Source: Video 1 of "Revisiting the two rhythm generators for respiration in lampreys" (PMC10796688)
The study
The authors use lesions, electrical recordings, drug injections and axonal tracers in isolated brainstem preparations of the sea lamprey (Petromyzon marinus) to work out which brainstem regions generate its two breathing rhythms: a fast one (around 1 Hz) and a slow one made of less frequent, stronger gill contractions.

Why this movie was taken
It belongs to the lesion experiments. Earlier studies disagree on whether the fast rhythm arises near a giant neuron called isthmic cell 1 (I1) or further to the side. The movie shows a semi-intact preparation with the gill apparatus kept so breathing movements can be seen; most of the spinal cord, the mesencephalon and the prosencephalon have been removed. There are two successive parts, labelled on screen: "I1 region intact", then the same preparation with "I1 region removed" (medial part of the isthmus cut out). Greyscale picture; no marker or dye is mentioned. Life stage, playback speed, timing and scale are not given. The view and magnification may change between shots.

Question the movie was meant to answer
What breathing movements do the gills make before and after the I1 region is removed, and do they differ?

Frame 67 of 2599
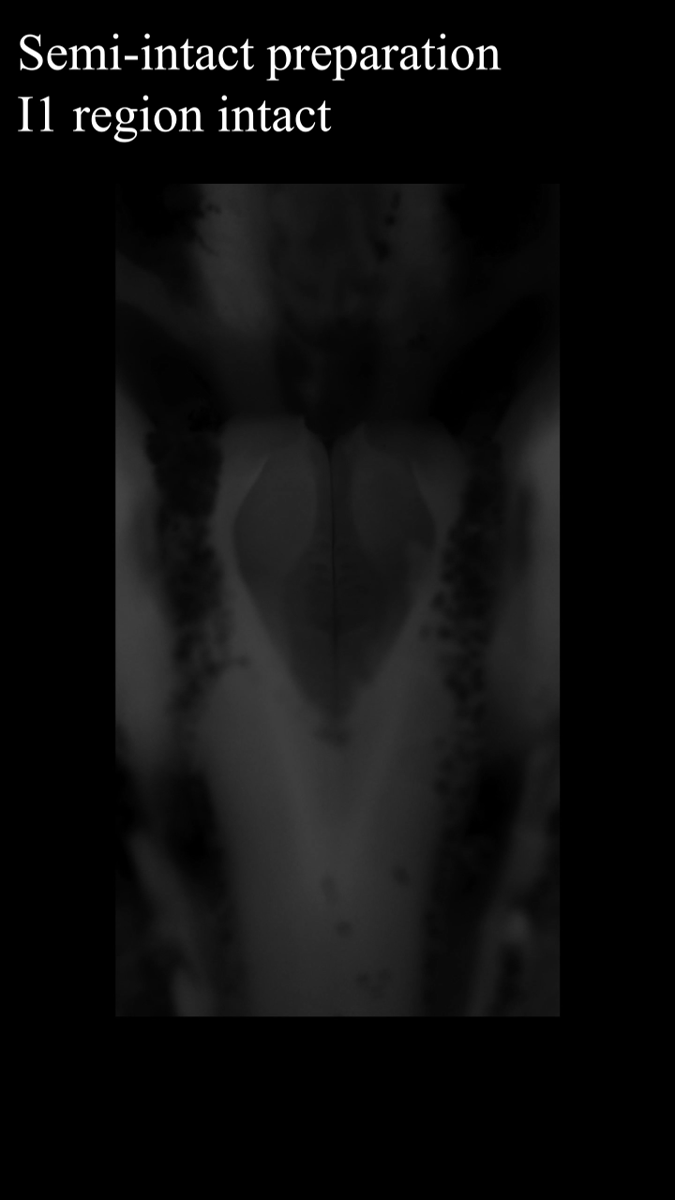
The exposed lamprey hindbrain still holds the circuit that drives breathing, here with the I1 region in place according to the label. This looks like a dorsal view with the front end uppermost: the opened fourth ventricle forms a dark, kite-shaped floor split by the midline groove and tapering backward toward the caudal hindbrain. The blunt front edge probably marks where the midbrain and forebrain were cut away, so the isthmus, with the paired I1 neurons, should lie just behind it near the midline. The single cells cannot be picked out.

In lampreys generally, rostral hindbrain neurons send rhythmic excitation to facial, glossopharyngeal and vagal motoneurons farther back. These contract the gill muscles to expel water, and elastic recoil of the branchial cartilage refills the pouches. Because the circuit generates its rhythm within the brainstem, breathing can continue without forebrain or most of the spinal cord.

The lesion will test whether the medial isthmus is needed for the fast rhythm. If the generator lies farther laterally, as work on the paratrigeminal respiratory group suggests, fast gill movements should survive. This dim shot shows the brainstem's anatomy but not clearly the gills, and a single frame cannot reveal rhythm, so the breathing state is still unknown.

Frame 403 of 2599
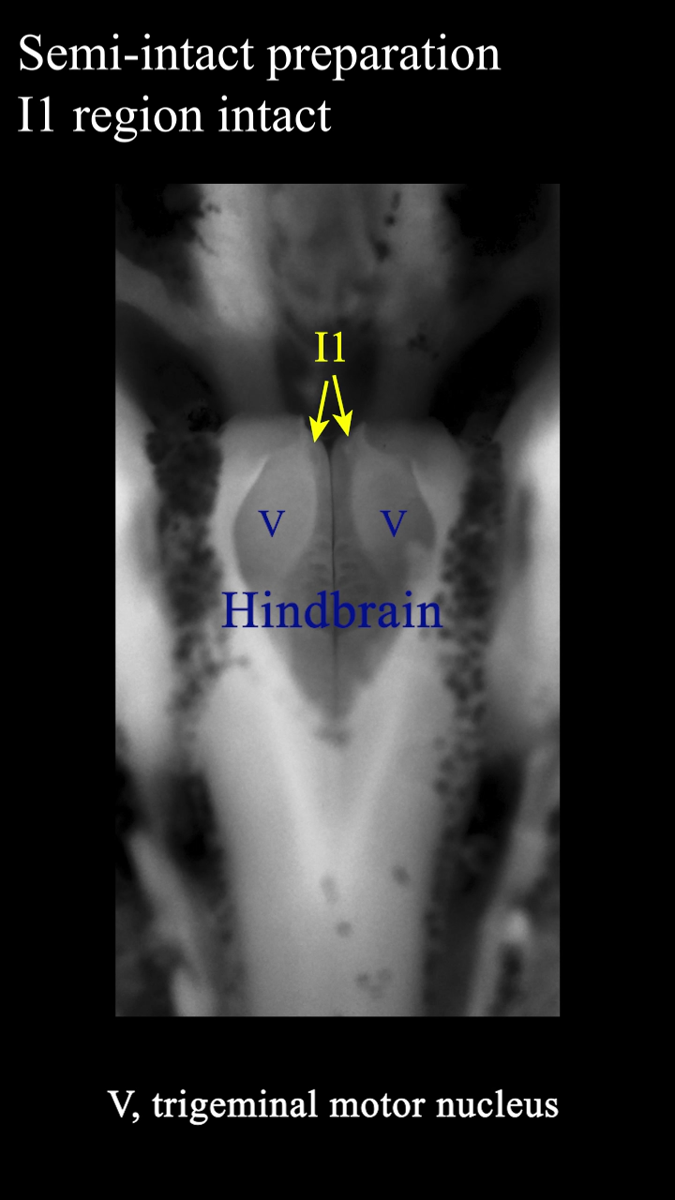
The hindbrain shows no visible movement over this interval; the tissue brightens as the shot fades in, which says nothing about neural activity. The labels confirm that the midbrain and forebrain were removed along the blunt front edge, so any rhythm seen later cannot depend on them.

The I1 cells are marked close on either side of the midline, right behind that cut, though their cell bodies are not resolvable. The trigeminal motor nuclei form the paired swellings farther back and to the side; in lampreys generally, their motoneurons drive oral and velar muscles. In other work the paratrigeminal respiratory group lies rostral and lateral to these nuclei, so a medial isthmic cut could remove I1 while probably sparing it. That separation makes the two proposed sites testable in one preparation.

The stillness is not evidence of absent breathing: the gills are not clearly in view, and this may be a still picture.

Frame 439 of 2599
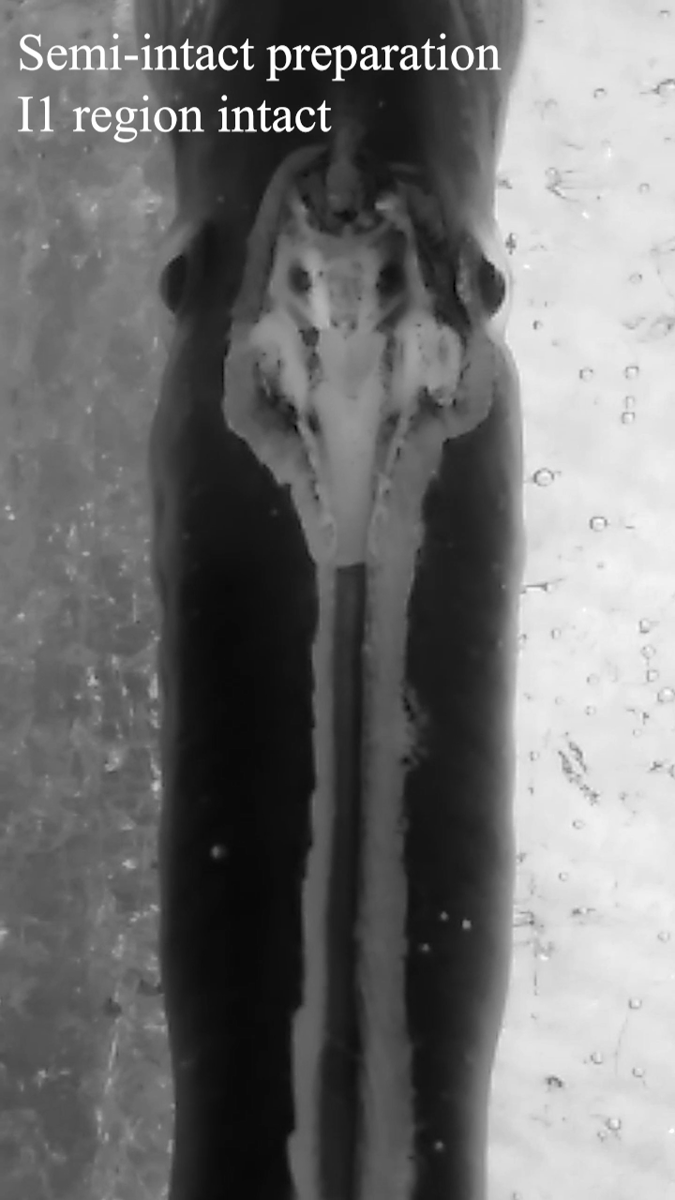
The preparation keeps the hindbrain connected to the branchial region it drives, and this wider dorsal view finally brings that output into sight. The brainstem lies in the opened cranium, flanked by pale swellings that are probably the otic capsules. It ends abruptly behind the head, leaving a dark channel along the back where the spinal cord was removed. Any gill contraction along these flanks would therefore have to be commanded through cranial nerves, mainly the vagus, rather than through spinal motoneurons.

The well-formed eyes suggest an animal past metamorphosis, since larval eyes are small and buried under skin. In lampreys after metamorphosis, gill muscles pump water both in and out through the gill pores, so each breath should narrow the branchial body wall and recoil should widen it again. The flanks' outlines are now visible, but this is a new shot at a lower magnification, with only one frame so far, so no breath can yet be identified.

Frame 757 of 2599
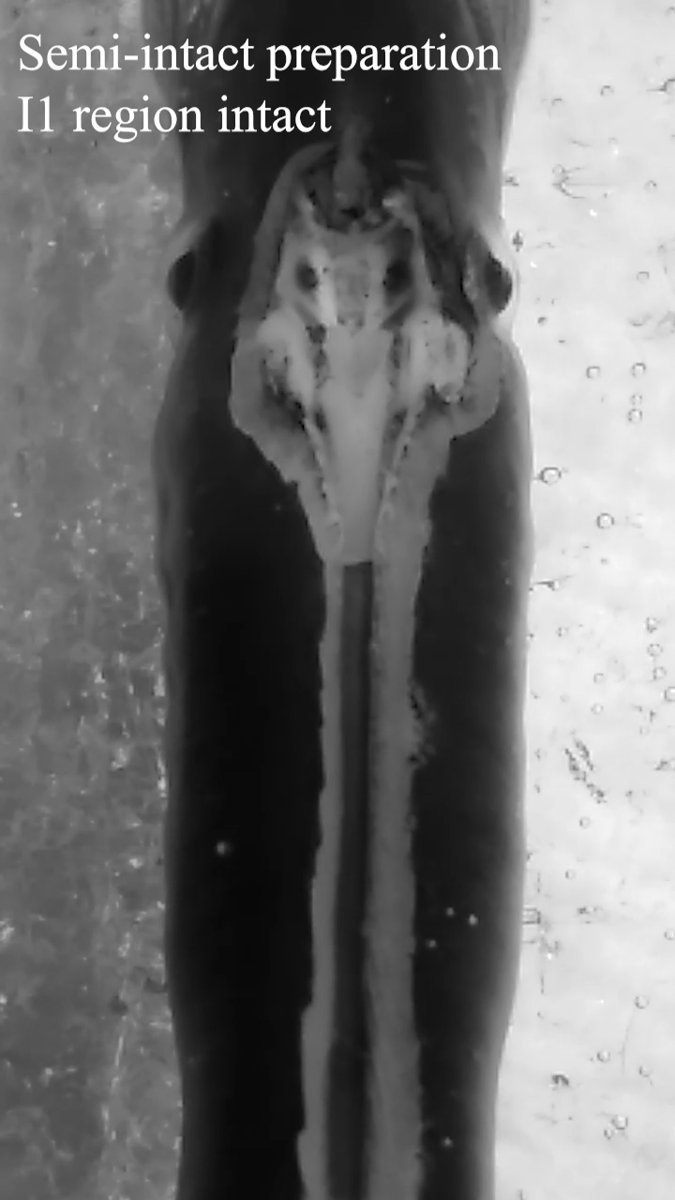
With the I1 region intact, the brainstem drives a steady fast rhythm, breaks it with a stronger, struggling event, pauses, and starts again. Both branchial walls dip inward and spring back every 10 to 15 frames, narrowing the gill region by about 3% while the eyes keep their spacing and the background stays put. That is what brief vagal bursts and elastic recoil of the branchial basket would produce, and the authors' labels call this shallow rhythm fast.

The event labelled slow rhythm with struggling looks different. After one compression at about frame 561, the flank behind one eye stays drawn in at about 576–586, the hindbrain is pulled backward and sideways against the still background, and the rear gill region and trunk swell by about 4–5%. Trunk or head muscle is probably contracting together with the gills, so the depth of the slow breath cannot be separated from the struggle.

The gills then stay expanded for about 40 frames, with at most one weak dip, before regular breaths return at about 631. The two patterns share the gill motoneurons, and the gap suggests that strong contractions transiently silence the fast generator, although the struggle itself could do so.

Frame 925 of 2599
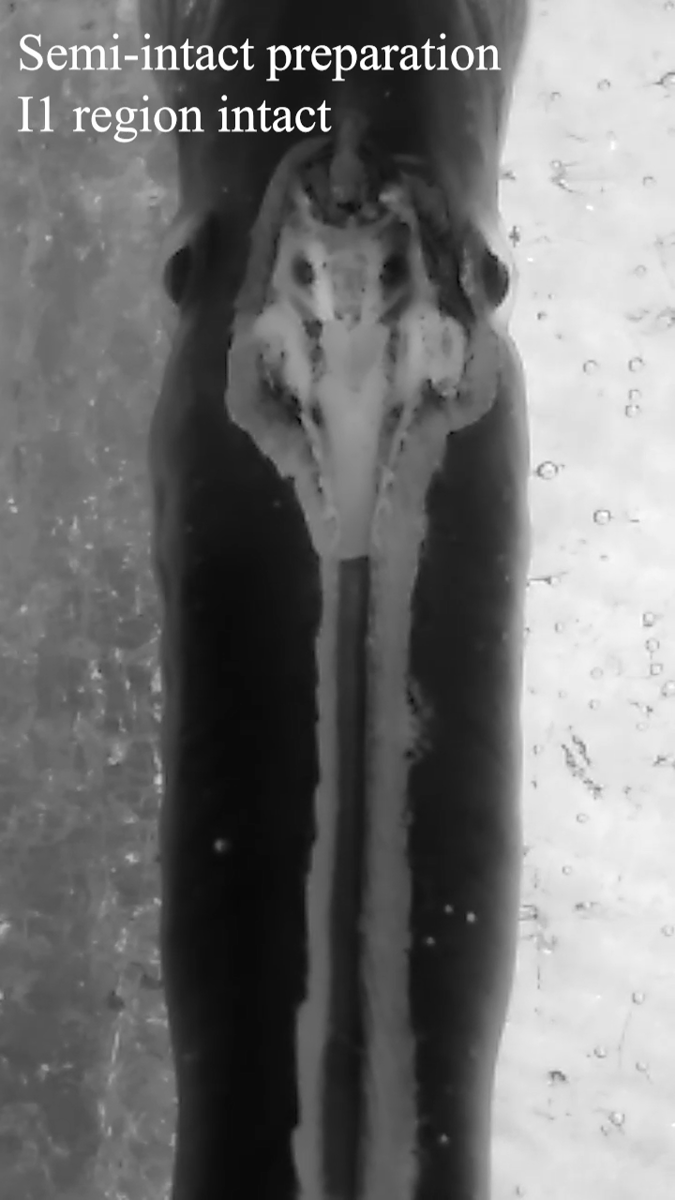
With the I1 region still intact, the hindbrain keeps up a regular fast rhythm through the whole interval. About a dozen breaths pass, roughly one every 12 frames: both branchial walls move inward together, the bulge behind the eye flattens, and both spring back while the eyes keep their spacing. The narrowing averages 2–3% of body width and reaches well back along the gill area, fading only toward the trunk, so most of the gill pouches are probably compressed on each breath.

The trunk also sways slightly to one side with every breath while the background does not move. This sway is therefore muscle-driven and in step with breathing, rather than drift of the preparation.

No strong slow-rhythm contraction and no struggling interrupt the series. Brief, shallow, evenly repeated compressions are what the fast generator should produce through the vagal motoneurons. This stretch gives a usable pre-lesion baseline for depth, extent along the gills and rate in frames, though not in Hz, because playback speed is unknown.

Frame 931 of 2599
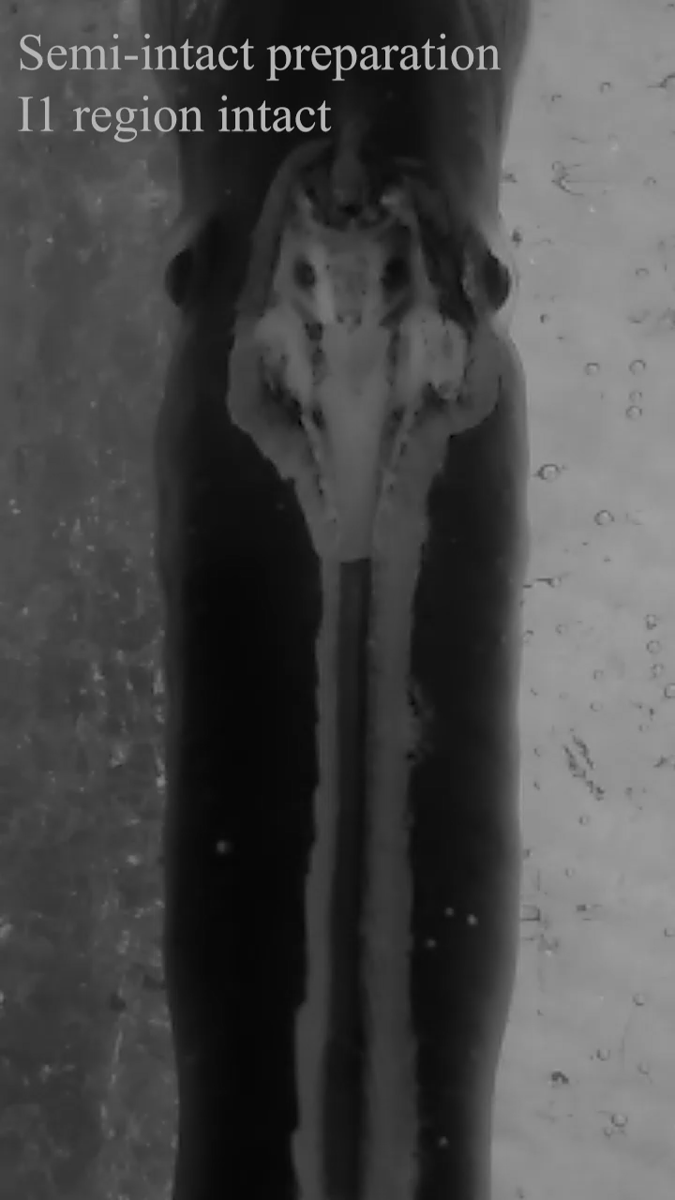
The brainstem is probably starting the next fast breath as the shot with the I1 region intact fades out. The branchial wall behind one eye moves slightly inward about when the next compression is due in the regular series just seen. The dimming shifts the apparent edge of a dark body, so this last small movement is less secure than the breaths before it, and no recoil is seen.

The fast rhythm was still running up to this fade, so the dimming is an edit and does not mean breathing is stopping. Nothing here yet tests the lesion.

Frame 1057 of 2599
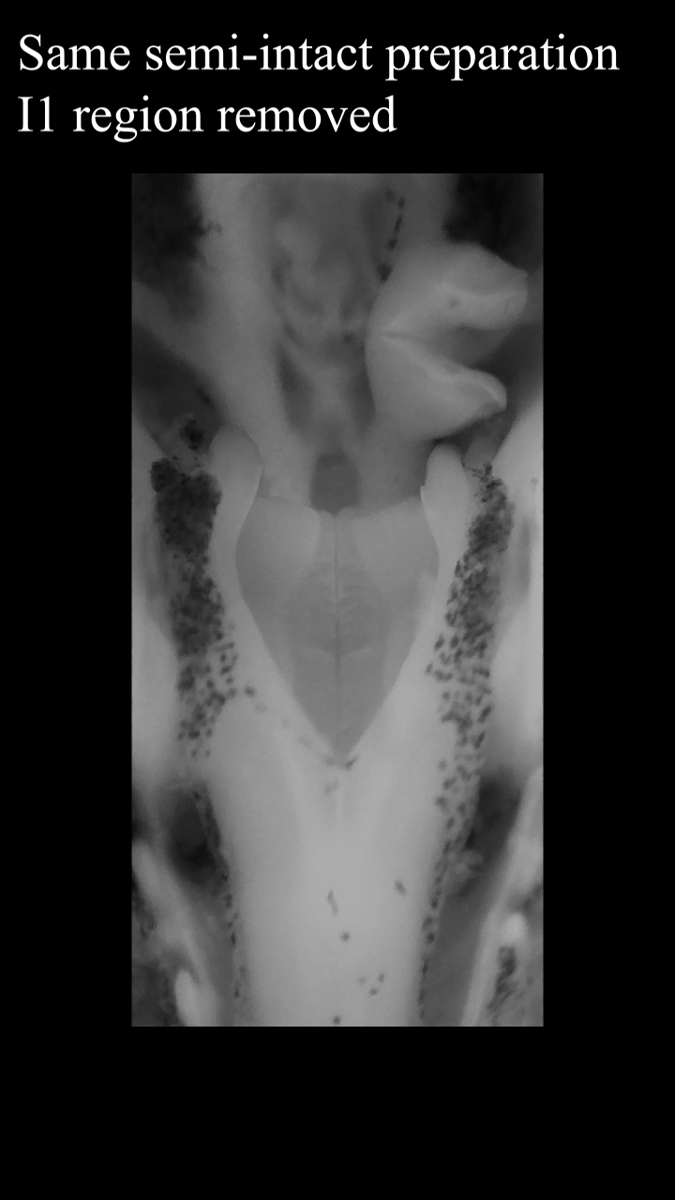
The hindbrain has now lost its medial isthmus, and with it the I1 neurons according to the label. The front end of the ventricle floor stops at a fairly straight cut edge with an empty, dark gap at the midline, where the I1 cells were marked earlier. Pale tissue still projects forward on both sides of the gap, so the cut spared at least part of the lateral rostral hindbrain. That is probably where the paratrigeminal respiratory group survives, though its cells cannot be identified here. The large folded piece lying in front is of uncertain origin.

Farther back, the ventricle floor and caudal hindbrain look continuous, so the branchial motoneurons and their descending drive are probably preserved. The medial cut may also have severed some crossing fibers that help synchronize the two sides. If I1 were essential, the fast rhythm should now fail; a lateral generator should keep it going. This close view excludes the gills, so the breathing state is still unknown.

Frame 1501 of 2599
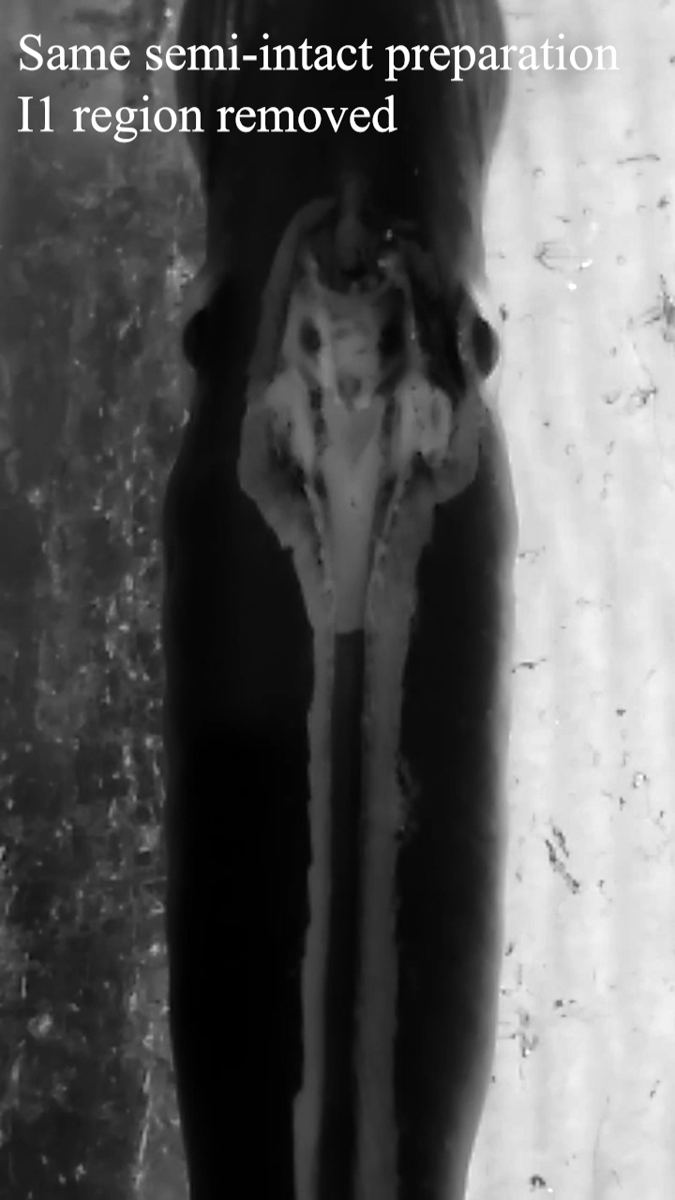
The hindbrain is now physically separated from the I1 neurons: the folded piece in front of it, whose origin I had left uncertain, is the excised isthmus, with one I1 site marked on each half. The cells themselves remain unresolved. The marked cut crosses just in front of the trigeminal motor nuclei, then turns forward along both sides, leaving these nuclei and pale lateral tissue attached. This supports probable sparing of the paratrigeminal respiratory group, although a cut so close could damage its medial fibers.

In lampreys generally, I1 is a reticulospinal neuron. Removing the spinal cord had already cut its descending axon, so any influence on breathing here would have had to act within the brainstem. The lesion removes that possibility too, along with neighboring neurons and passing fibers.

The wider view returns both branchial walls to sight, but one frame at the start of the shot cannot show whether they are beating.

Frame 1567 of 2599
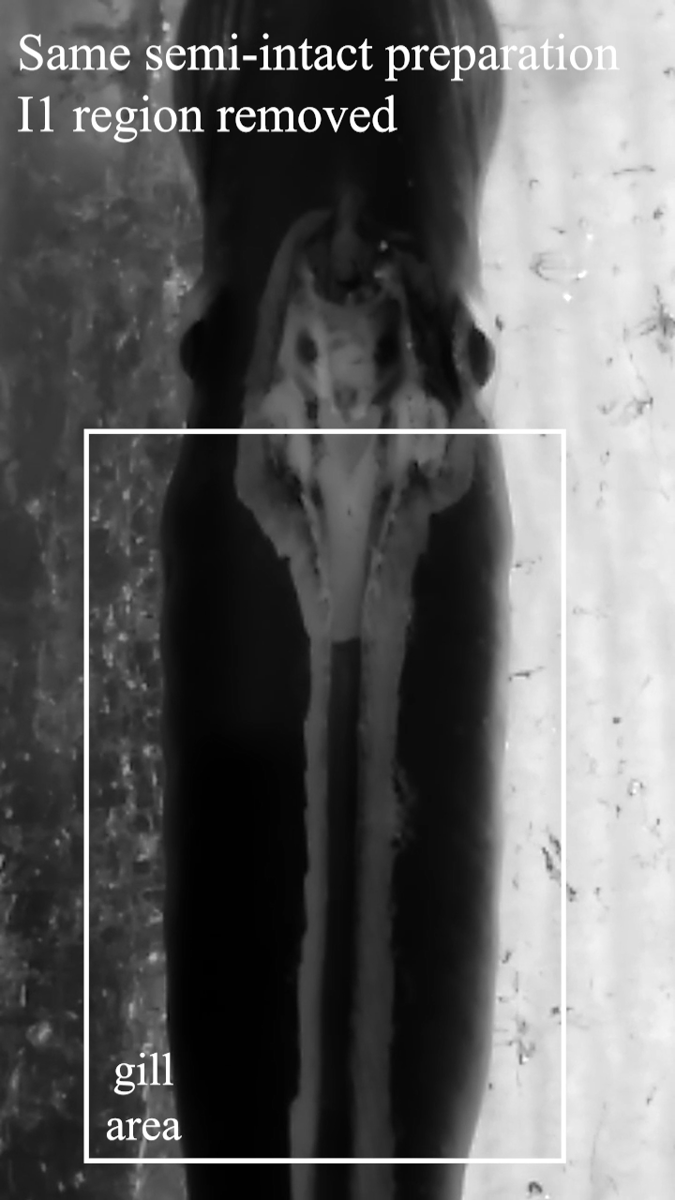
Without the medial isthmus, the gills are still making shallow, repeated breaths. From the start of this shot the branchial walls dip inward relative to the eyes and recoil at about frames 1516, 1531 and 1561, with a weaker dip between, while the eyes keep their spacing. The view itself drifts, but drift carries eyes, hindbrain and background together and cannot flatten the bulge behind the eye. The deepest of these dips moves one wall by about 1% of body width.

Small, brief compressions a short interval apart are the same kind of movement as the fast rhythm with I1 present. The hindbrain that remains, probably including the lateral paratrigeminal tissue, can therefore still excite the vagal motoneurons rhythmically. A few breaths do not yet show whether the rate or strength has changed.

No forceful slow-rhythm contraction and no struggling occur, and since slow events are infrequent, missing one here is uninformative. The new label marks the gill area but names no rhythm.

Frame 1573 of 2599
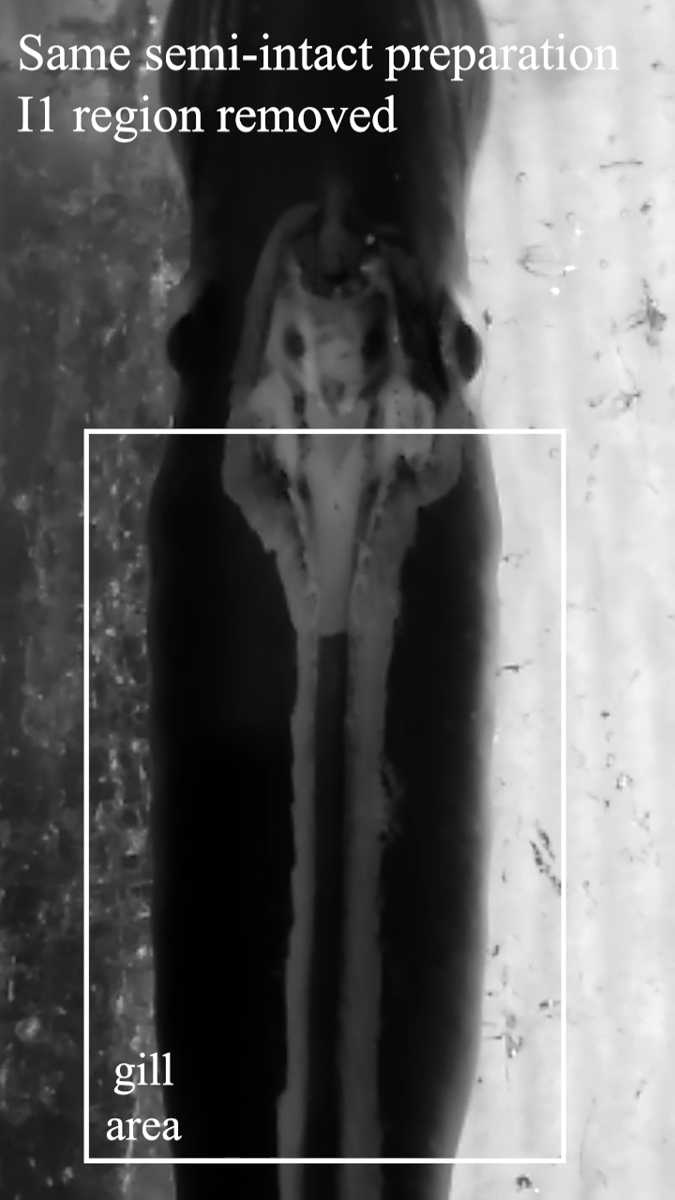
The gills are expanded between breaths without the medial isthmus. The last compression has already recoiled, and the branchial walls hold their distance from the hindbrain through these few frames, which are fewer than one breathing cycle. Stillness here is the interval between two vagal bursts, not failure of the rhythm.

The whole preparation jumps sideways early in the interval. Eyes, hindbrain, branchial walls and background marks all shift by nearly the same amount, so a jolt of the camera or dish is the cause rather than a contraction, which would bring the walls toward each other.

